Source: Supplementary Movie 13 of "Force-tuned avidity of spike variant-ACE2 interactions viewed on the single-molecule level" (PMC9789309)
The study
The authors use high-speed atomic force microscopy (AFM), single-molecule force spectroscopy and simulations to examine how SARS-CoV-2 Spike trimers (Wuhan-1 reference, a glycan-site mutant, Delta and Omicron B.1.1.529) move and interact with the receptor ACE2.

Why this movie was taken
It belongs to a pair (Movies 12 and 13) on Delta and Omicron Spike with ACE2. From the order in the text this one is most likely Omicron, but the caption does not say so. Purified Spike made in HEK cells was placed on mica and imaged in buffer; for such recordings, soluble dimeric human ACE2 (10 µg/ml) was added to the fluid. No cells or fluorescent labels are present. It is a single panel of AFM topography; a brighter colour should mean greater height. A red arrowhead is drawn in; in the paper's figures red arrowheads mark ACE2, so it probably does here. Scale bar 20 nm. The printed clock runs from 0 to 162.060 s over 445 frames, about 0.365 s per frame.

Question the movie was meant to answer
How do ACE2 and this variant Spike trimer behave relative to each other over time?

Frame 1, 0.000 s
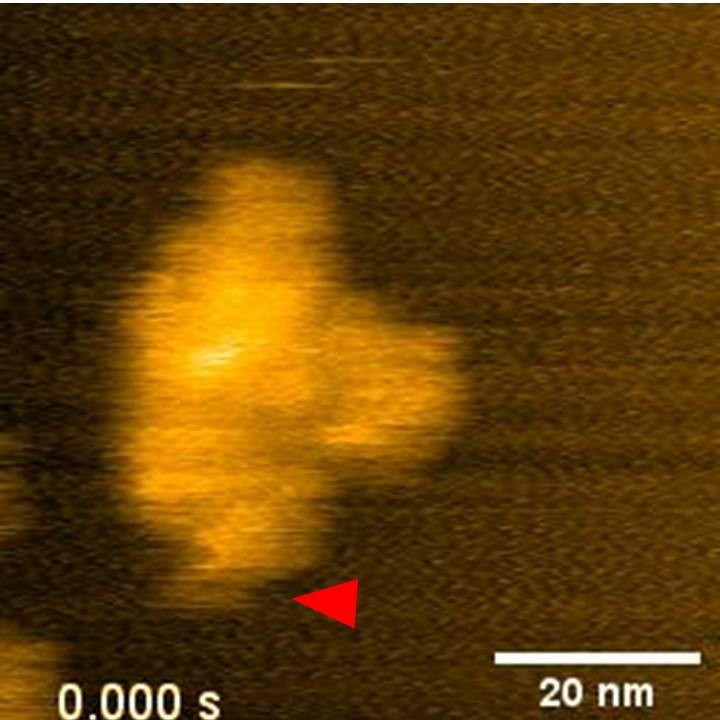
A Spike trimer lies on mica in buffer with a smaller protein, probably ACE2, already at its edge. Each Spike protomer carries a receptor-binding domain (RBD) on the S1 part that sits over the S2 fusion machinery. From structural work, an RBD must hinge from "down" to "up" to expose its ACE2-binding surface; on a virion, that contact tethers the virus to the cell and helps prime S1 shedding and fusion. Soluble ACE2 is a dimer, so it could hold one RBD, or two if geometry allows. Omicron, probably the variant here, has many RBD substitutions, some strengthening the ACE2 interface and others costing contacts. The recording asks whether the pair stays joined, how the lobes move, and whether ACE2 lets go.

At the start, the trimer has a tall centre with lobes reaching outward, plausibly protomers or their S1/RBD regions splayed on the mica. The whole assembly spans about 44 by 33 nm, larger than a compact trimer, though tip broadening inflates this. At the arrowhead, a lower, fainter extension continues from one lobe without a gap, consistent with bound ACE2. One frame cannot separate specific binding from adsorption alongside, nor show where Spike ends and ACE2 begins.

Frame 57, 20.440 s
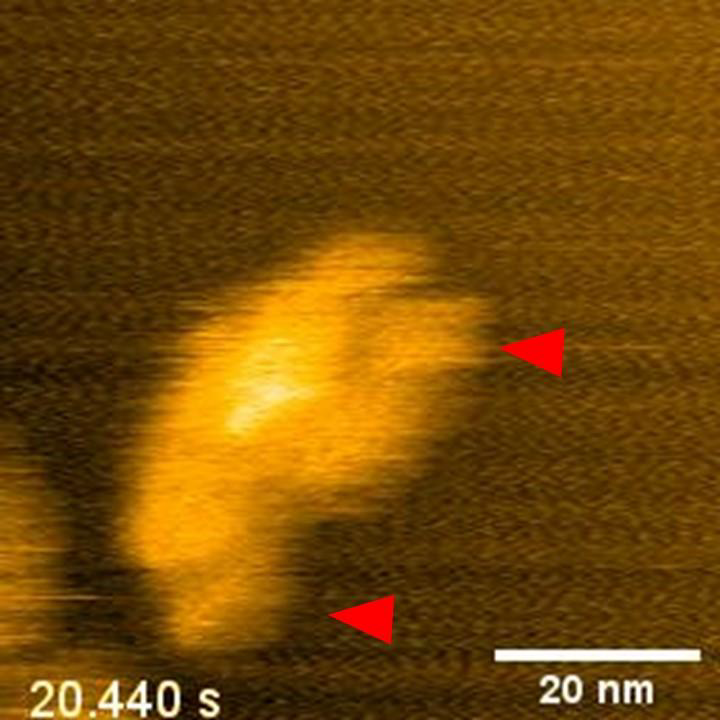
The Spike's arms swing around a tall core that never breaks up, and the probable ACE2 on the lower arm already loosens and returns several times. At 8.030, 11.680, 12.410, 16.060 and 19.710 s the arm's outer end becomes a streaky fragment at or just beyond the tip, marked by a white arrowhead; one scan later an end-piece is back, marked orange. White therefore probably means apparently unbound and orange rebound. ACE2 may really leave the RBD, but a partner moving faster than the scan, a mobile RBD or the tip dragging a weakly held protein would look the same. At 7.665 s the arm also briefly joins a neighbouring protein.

Arrowheads visit all three arms, three together at about 17 s. If they mark ACE2, more than one protomer can offer an up RBD, though one dimer may bridge two arms. The upper arm is very mobile: its tip extends, turns ragged and is marked white at 4.015, 5.110, 12.775 and 20.075 s. By 20.440 s it lies nearly against the side arm. Flexible S1 hinges under thermal motion probably allow this, with mica adhesion and the tip contributing.

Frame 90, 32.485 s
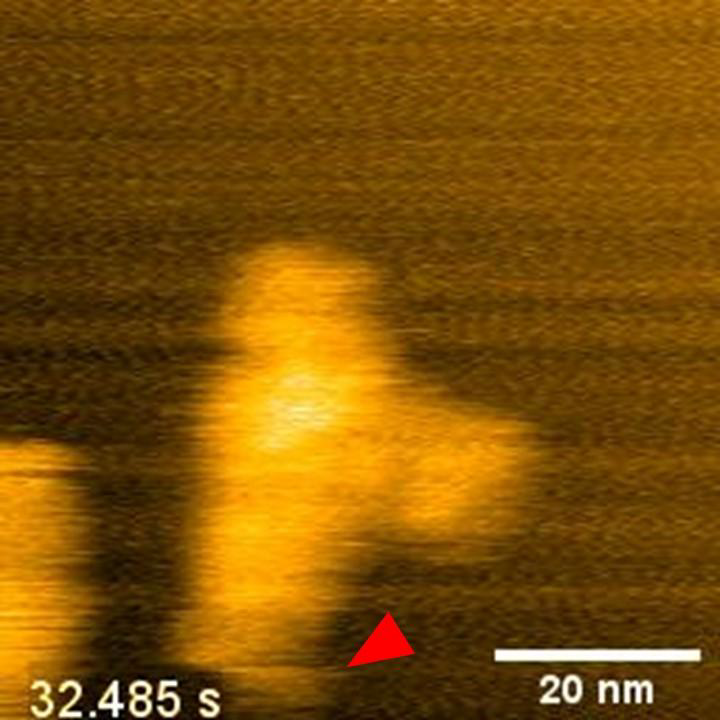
The side arm swings as a hinged unit and its own probable ACE2 briefly comes loose. At 21.170 s the arm's edge breaks into scan lines and a small streaky piece lies free below it, marked white; by 21.535 s the arm is whole again, marked orange. ACE2 probably moved too fast to trace and then settled, though a mobile RBD would look similar. The arm parts from the upper arm by about 22.6 s, tilts back toward it at 26.3 s, then turns away by 30.7 s, so their closure was temporary and a rigid ACE2 bridge looks less likely. This reversal over seconds fits thermal motion about a flexible joint, slowed by mica contact.

The lower arm keeps changing at its outer end. Its fainter end-piece bends toward the neighbouring protein at 27.740 s, and the tip is marked white at 28.835, 29.565 and 31.025 s, with an orange return mark in the next scan each time. At 29.565 s the tip is plainly streaky; in the other two it lies near the edge of the scanned field, so loss there is less certain. By 32.485 s an end-piece is attached. The tall core, probably S2-rich, remains whole.

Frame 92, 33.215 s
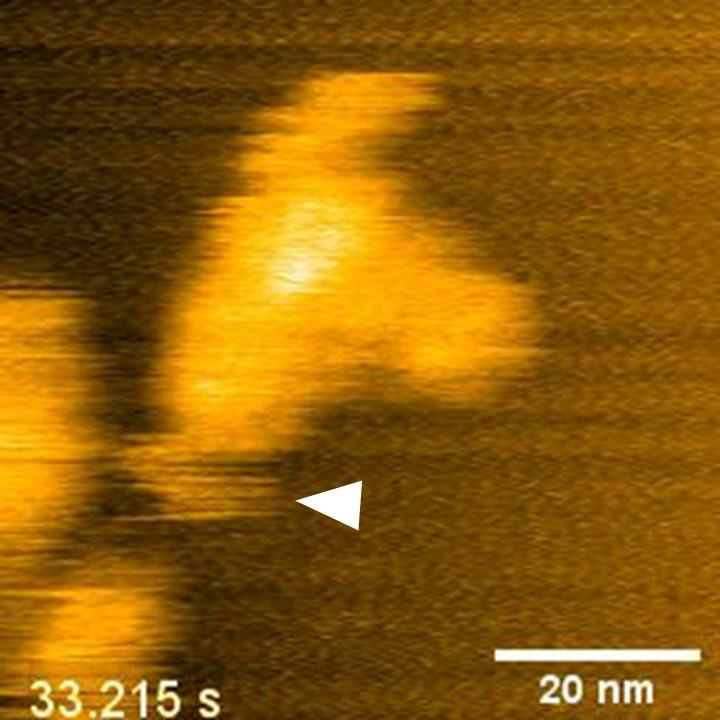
The lower arm's probable ACE2 loosens again, this time over two successive scans. At 32.485 s its end-piece was joined to the arm. By 32.850 s a streaky fragment lies just beyond the arm tip across a dark gap, and at 33.215 s the signal there breaks into separate scan lines close to the arm. White arrowheads mark both, as at earlier losses on this arm. The ACE2 is probably moving faster than the tip can scan it, either on a partly broken RBD contact or hopping and rebinding nearby. A mobile RBD, or the tip dragging a weakly held protein, could look the same.

The side arm stays lobed, so looser contact on one protomer does not visibly unsettle it. The upper arm has narrowed and bent, with ragged edges, consistent with continued hinge motion. The complex moves about 10 nm and then 5 nm between these scans, and neighbouring material shifts along with it, so the displacement is mostly the scan field moving, not Spike travelling.

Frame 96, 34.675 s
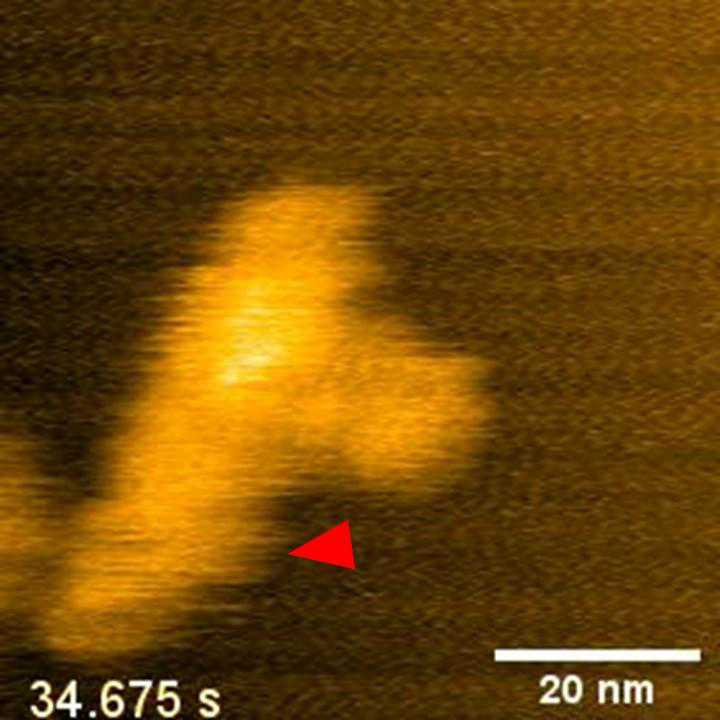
The lower arm's probable ACE2 comes off or becomes too mobile to image, and within about 0.4 s the arm has a partner at its tip again, so this contact looks dynamic rather than permanently lost. At 33.580 s a fainter end-piece is back on the arm. At 33.945 s the arm ends in a bare, rounded lobe with only weak scan streaks beyond it, the clearest unbound-looking state yet. By 34.310 s protein spans the gap, and at 34.675 s a long, lower extension is continuous with the arm.

The returning partner need not be the same molecule. A neighbouring protein came closer to the Spike before the merger and probably forms part of the extension, so capture of a second ACE2, rebinding of the first or simple crowding on mica all fit. The arrowhead stays red at the nearly bare tip, so its colour is not a reliable bound-state label.

The core stays intact, and the side arm draws in at 33.945 s and then swings out again, continuing its hinge motion.

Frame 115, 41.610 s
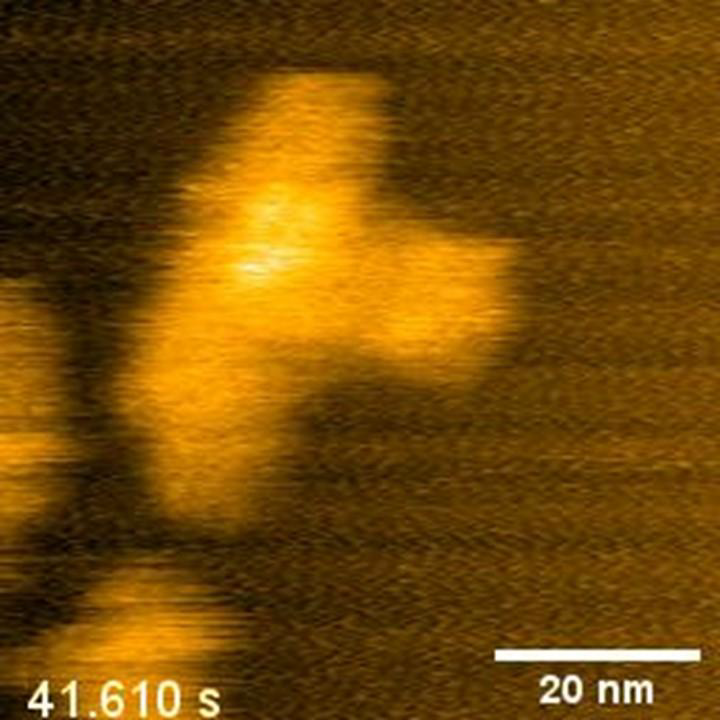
The lower arm's contact with the partner at its tip is reversible, switching between joined and parted over a second or two. The long extension stays continuous through 36.865 s. By 37.960 s only scan streaks bridge the arm and a separate protein below, so the linking piece, probably ACE2 or a loose RBD, is moving faster than the tip scans. The two are continuous again at 39.420 s, then part by 40.515 s and remain about 4 nm apart at 41.610 s. The extension I called a possible recaptured ACE2 therefore probably included this neighbouring protein, which may be another ACE2 or simply material on the mica.

The arm still ends in a paler, tapered piece, so ACE2 could remain bound there; the bare RBD region could look similar, and no arrowhead now marks it. The upper arm turns ragged at 37.960 and 39.420 s, then sharpens, while the side arm stays extended and the core intact. Losing this contact does not visibly destabilise the trimer.

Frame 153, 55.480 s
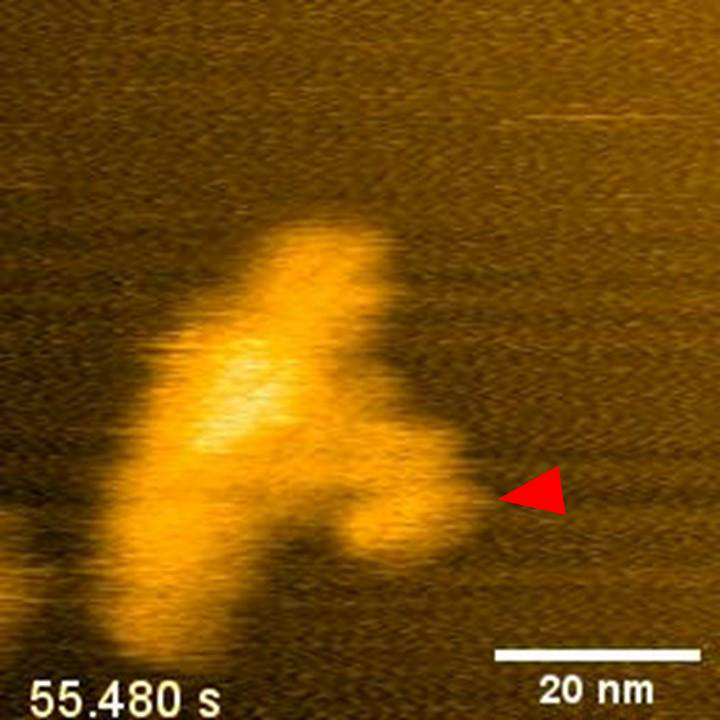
The protein that kept touching the lower arm has gone from beside the complex, while the Spike stays intact and keeps flexing. It is still separate below the arm at 43.800 s and absent by 46.355 s, although the Spike has barely moved in the field, so it probably desorbed or diffused away. That supports a weak, reversible contact, but not specifically RBD-ACE2 unbinding, because its identity is unknown. The lower arm keeps roughly its earlier length, so it may still carry ACE2 or may simply be a bare S1 region.

The upper arm stretches out, narrows at 48.545 s, then broadens with ragged edges at 50.735 s, where an arrowhead marks its tip. A mobile ACE2 or a rotating RBD could produce this. The side arm becomes a rounded lobe on a slimmer neck at 46.355 s. By 55.480 s its marked outer end hooks toward the lower arm, suggesting a second flexible point, perhaps at the RBD-ACE2 junction, beyond the hinge at the core. The two arms remain apart, so no bridge is visible.

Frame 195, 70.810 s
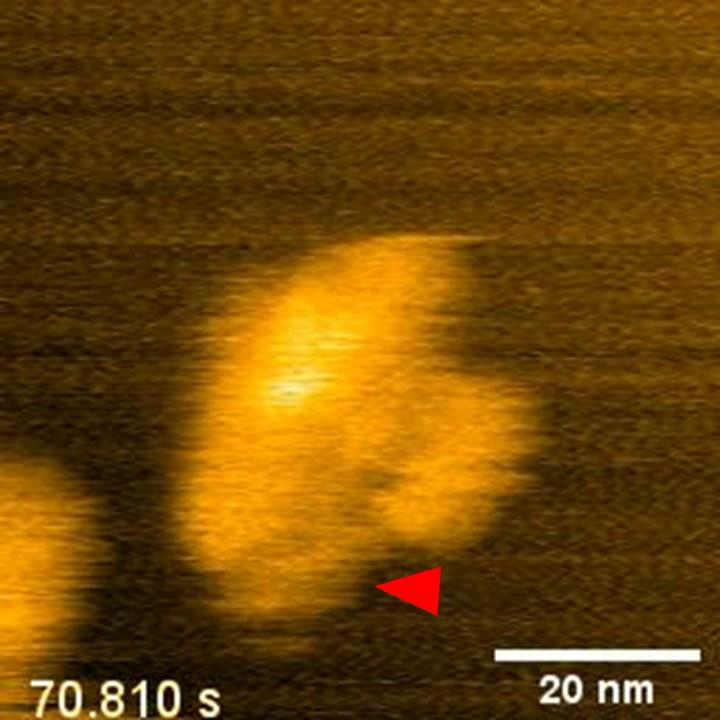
The lower arm repeatedly loses and regains a partner, so this contact looks reversible. At 56.940 s its end-piece is replaced by detached scan streaks beyond a blunt arm, and streaky protein is back by 57.305 s. A long, lower extension links the arm to protein on the mica at 63.145 s. The link is streaky and marked white at 63.875 s; by 65.700 s that protein is separate and only streaks lie beyond the arm's ragged end. At 67.525 s the tip breaks up again, then a streaky end-piece reconnects and is continuous by 70.810 s. ACE2 probably moved too fast to image and settled back on the RBD, though a mobile RBD or a different ACE2 molecule would fit. Each white mark is followed within two scans by an orange one at the returned end-piece, supporting unbound and rebound readings. The separate protein has gone by 70.810 s.

The side arm, a rounded lobe by 58.035 s, shows its own event at 67.525 s: a lower piece separates beneath it, marked white, and the arm is one lobe again a scan later. By 70.810 s it folds toward the lower arm, leaving only a small cleft. Hinge motion brings different arm pairs together, but no ACE2 bridge is resolved. The core stays whole.

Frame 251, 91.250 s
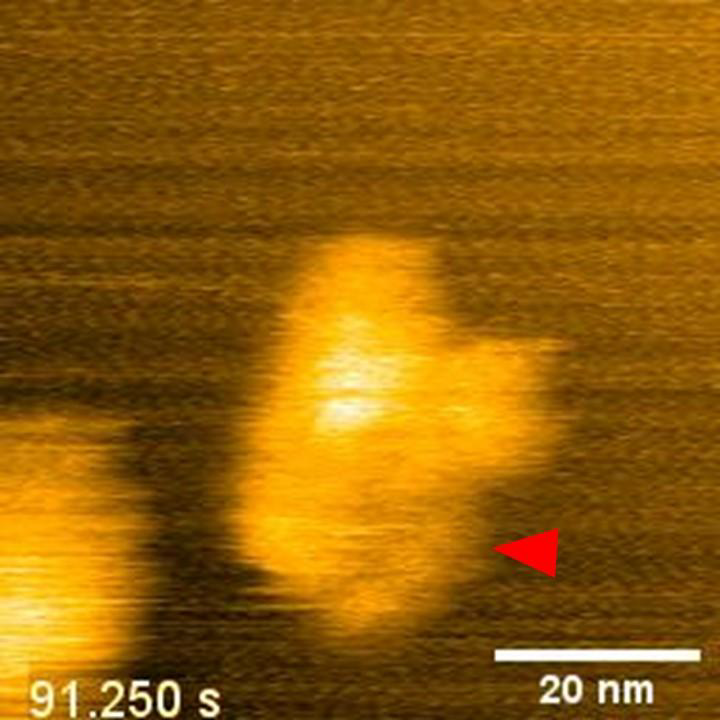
The lower and side arms both lose and regain their probable ACE2 many times, usually within one scan. On the lower arm, only streaks lie beyond a bare, taller knob at 73.730 s; by 74.095 s a paler, lower piece projects from that knob, the clearest candidate yet for an S1/RBD-ACE2 boundary. Similar breaks, marked white, follow at 75.920, 77.015, 84.680, 86.870 and 88.330 s, each with an orange-marked end-piece back in the next scan. The end-piece also kinks and touches the neighbouring particle at 84–85 s, and by 91.250 s the arm is broad, with pale material toward the side arm. The side arm sheds a streaky piece at 80.300, 85.410, 86.140 and 86.870 s and is a whole lobe again within about a second each time.

Pulling experiments on Omicron Spike gave unbinding rates of only a few per million seconds (PMC13528683). If this is Omicron, so many real dissociations in 20 s are unlikely: ACE2 is more probably swinging on a held or weakened contact, or being disturbed by the tip. A mobile RBD fits too.

The fold of the side arm against the lower arm reopened by 74.095 s. The core stays whole.

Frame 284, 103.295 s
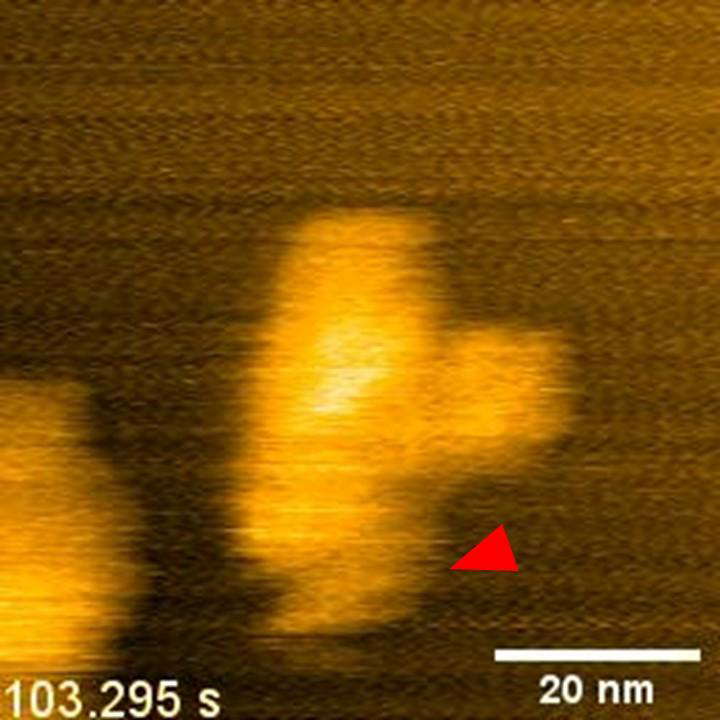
The lower arm's probable ACE2 alternates between swinging on its contact and briefly breaking up into streaks, so the pair looks flexibly and perhaps intermittently joined rather than rigidly docked. At 92.345 s separate scan lines lie across a dark gap beyond the arm, marked white; by 92.710 s the arm has a rounded end, marked orange. A paler piece hangs beside a taller knob at 97.090 s and is marked white at 97.455 s although pale material still joins the knob, so that mark does not show a clean gap. By 99.280 s the arm is slim with no distinct end-piece. At 101.105 s the tip is streaky and marked white, a lower piece is back at 101.470 s, and it hooks beneath the knob by 103.295 s. This recurring step in height strengthens the proposed S1/RBD-ACE2 boundary, although a mobile RBD alone remains possible.

The side arm carries the same pattern: a thin free streak lies below it at 92.710 s and is gone in the next scan, with further white marks at 94.535, 95.630 and 99.645 s. Orange marks on either arm follow white ones, so they probably denote return. The side arm bends toward the lower arm at 97.090 s and is separate by 103.295 s. The core stays whole.

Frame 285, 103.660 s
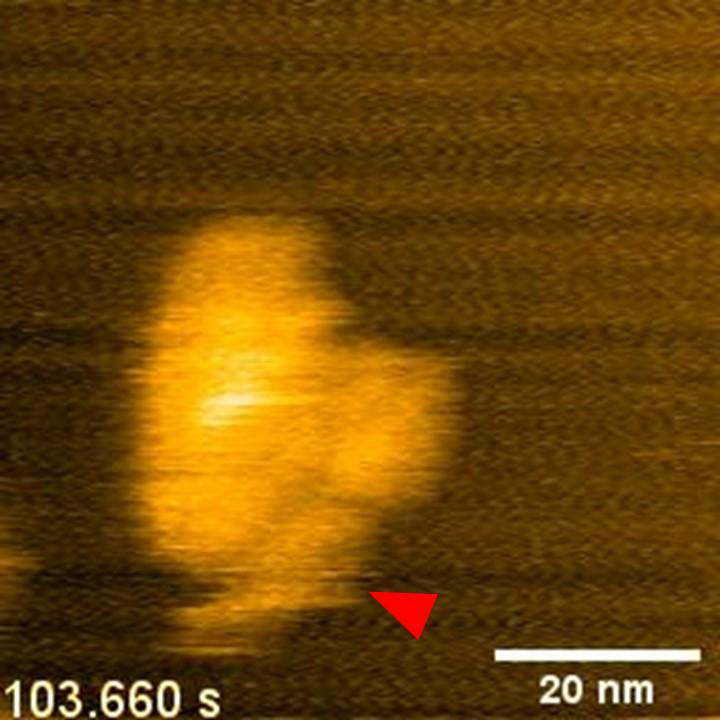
The lower arm's probable ACE2 keeps its sideways, hooked position for another scan, so this orientation lasts at least about 0.4 s and is not just a single-scan distortion. The paler piece still curves beneath the taller knob, with the dark notch between them preserved. Its far edge breaks into streaks, so the free end is probably moving faster than the tip can trace while the attachment to the arm holds. A mobile RBD remains possible.

The side arm broadens toward the lower arm, narrowing the cleft so that its lobe now nearly touches the hooked piece. Hinge motion probably brings them together. One ACE2 dimer could contact both arms, but no bridge is resolved, and earlier approaches of this kind reopened.

The core and upper arm keep their arrangement. The complex and the neighbouring particle both shift by about 10 nm in the same direction, so this is field displacement, not Spike travel or loss of the neighbour.

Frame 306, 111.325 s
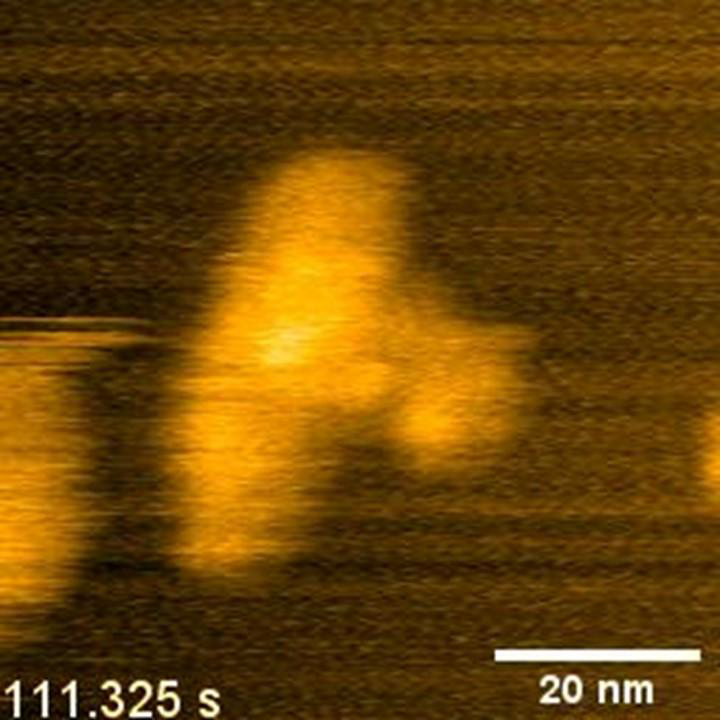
The lower arm's probable ACE2 swings from its sideways hook into line with the arm, supporting a flexible but persistent contact. The paler piece is tucked under the taller knob at 105.120 s, lies more nearly in line at 106.215 s, and is sideways again at 107.310 s, when the height step is especially clear. By 108.770 s the arm is slim and reaches about 27 nm from the core peak, against roughly 18 nm to the knob's end before. That lengthening fits ACE2 pivoting outward on the RBD, although the RBD or S1 could be unfolding from the arm's side. By 111.325 s the arm is shorter and broader, with pale material along its inner edge, so the partner may be folding back.

The side arm stays close to the core through 110.230 s, then becomes a rounded lobe on a slimmer, lower neck, probably by bending at its hinge. Its near-contact with the lower arm has opened, which argues against a lasting ACE2 bridge. The core stays whole.

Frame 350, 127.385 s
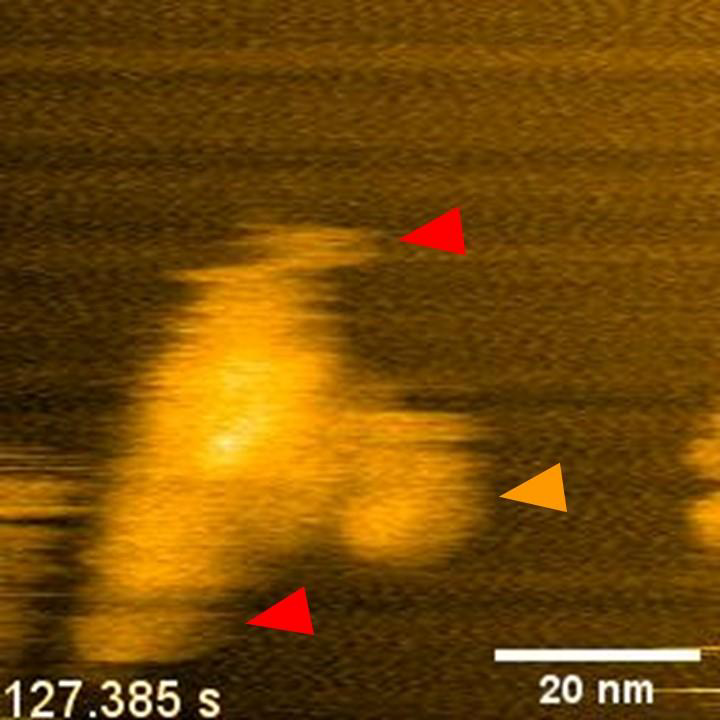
The lower arm's probable ACE2 first stays attached, then goes through a run of apparent losses and returns. At 113.880 s a paler end-piece hangs below the knob, reaching about 29 nm from the core peak, and it folds in to make a broad, rounded arm by 119.355 s. From 119.720 s it breaks into scan streaks, marked white again at 120.815, 122.640 and 124.830 s, with orange-marked end-pieces between. At 124.830 s the arm ends abruptly about 18 nm from the core. Bare BA.1 Spike arms elsewhere reached 18 nm on average from the centre of mass (PMC13528683), so this length fits an arm without ACE2. By 125.560 s a paler piece is back and at 127.385 s it lies beyond a faint height step. Rebinding, a second ACE2 or a folding RBD all fit.

The side arm swings up beside the upper arm by 119.355 s, shows a thin streak below it marked white at 127.020 s, then is a rounded lobe at 127.385 s. The upper arm's narrowed tip is now streaky and offset, with marks at 127.020 and 127.385 s, suggesting mobile ACE2 or RBD there. The core stays whole.

